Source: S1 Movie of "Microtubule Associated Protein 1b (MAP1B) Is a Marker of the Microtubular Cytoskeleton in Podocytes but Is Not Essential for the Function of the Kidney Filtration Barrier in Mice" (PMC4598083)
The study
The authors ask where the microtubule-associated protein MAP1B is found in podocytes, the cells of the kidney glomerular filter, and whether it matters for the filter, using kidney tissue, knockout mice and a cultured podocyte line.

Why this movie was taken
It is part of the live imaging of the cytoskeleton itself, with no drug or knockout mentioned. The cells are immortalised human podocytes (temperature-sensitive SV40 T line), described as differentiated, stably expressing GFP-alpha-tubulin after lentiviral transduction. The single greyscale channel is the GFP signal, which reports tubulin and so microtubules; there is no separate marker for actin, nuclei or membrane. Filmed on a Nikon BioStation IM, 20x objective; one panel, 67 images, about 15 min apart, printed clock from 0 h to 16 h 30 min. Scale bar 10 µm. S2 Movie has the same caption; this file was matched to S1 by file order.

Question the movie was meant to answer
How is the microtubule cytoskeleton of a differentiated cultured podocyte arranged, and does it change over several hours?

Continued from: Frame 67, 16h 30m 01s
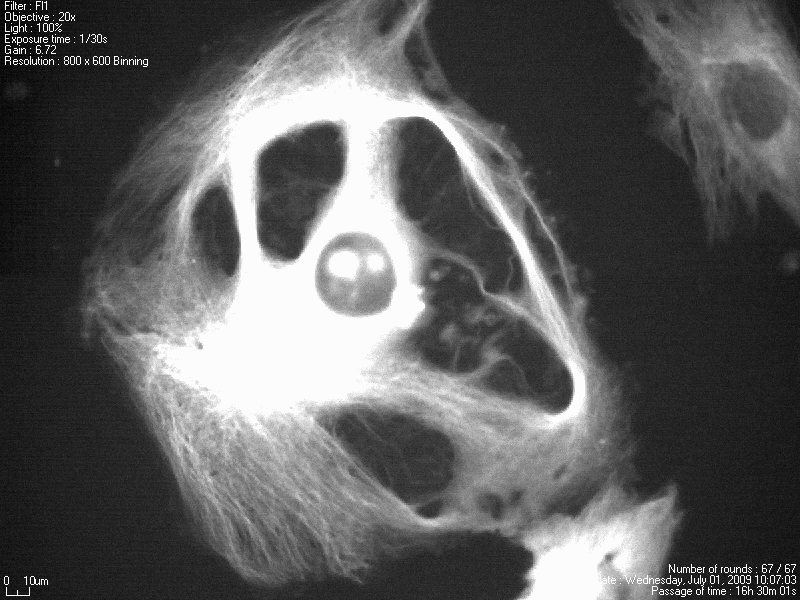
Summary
A podocyte in the kidney uses bundled microtubules to support its primary processes. This cultured cell shows bundles in a comparable role: spokes from a tubulin-rich cell body, joined by arcs around tubulin-poor windows, with finer arrays at the margin. It stays in interphase for 16.5 h and keeps that general plan while rebuilding its parts. By 2 h 15 parallel strands have merged into a thick cable. From 4 to 5 h 30 bright clusters move inward and the nucleus travels about 30 µm, then returns by 7 h. Between 7 h and 12 h 45 strands zip together, struts slide and windows round up or merge. By 14 h several bundles have slackened and splayed. An outer corner withdraws abruptly between 14 h 45 and 15 h, the far spoke then straightens, the upper margin sweeps in by 16 h 30, and tubulin signal ends concentrated around the nucleus. Crosslinking, motors, tubulin turnover and actomyosin tension probably act together, but only tubulin is labelled.

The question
Partly answered. The arrangement is clear at bundle level: 0 h shows dense perinuclear tubulin, spokes, connecting arcs and splayed peripheral arrays. Change over hours is also clear: comparing 0 h, 5 h 30, 10 h, 14 h and 16 h 30, hardly any strut or window can be matched throughout, although a spoke-and-arc layout remains. The network is therefore persistent in plan but not in its parts. The companion tubulin movie (S2) shows another cell with the same spokes and windows, but several of its windows persist and it changes less, so the layout recurs while the pace differs between cells. Frames 15 min apart cannot show growth, shrinkage or turnover of single microtubules. Two cells cannot establish what is typical of differentiated podocytes, and nothing here tests MAP1B.

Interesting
1. The nucleus rolls, reverses and shuttles, with its bright spots turning together. In S2 the nucleus moves under 1 µm per interval on average and its long axis stays within about 25°, so this is not a general feature. Changing motor or actomyosin forces could drive it: both can move nuclei in glioma cells, with the balance depending on the cell line (PMC3972233). The motion is certain, the cause is not. Test: label nuclear envelope and centrosome, image each minute, and inhibit dynein or myosin II separately.

2. The outer corner and the margin above withdraw about 25–30 µm within one interval, the far spoke then straightens, and the upper margin makes a similar 20 µm step at the end. This could be adhesion release that redistributes tension; I am moderately confident. Fine projections of the upper neighbour overlapped that margin from about 12 h and had parted by 14 h 15, and the lower neighbour met the lower corner by 15 h 15, so contact with neighbours may contribute. Test: image paxillin and actin alongside tubulin, and cut single spokes or detach corners by laser.

3. Perinuclear signal rises to saturation by 16 h 30 at unchanged displayed exposure and gain. Signal summed over the whole cell rises about 40% while its outline shrinks about 12%, and the S2 cell does not brighten. Thickening alone should move signal rather than add it, so accumulating GFP-tubulin probably contributes, though focus could too. Stress from repeated illumination is possible: in the companion actin movie (S3), filmed in another channel, the main cell collapses between 11 h 30 and 12 h. Test: confocal volume measurement with a cytosolic marker, total-intensity measurement without saturation, and sparsely illuminated controls.

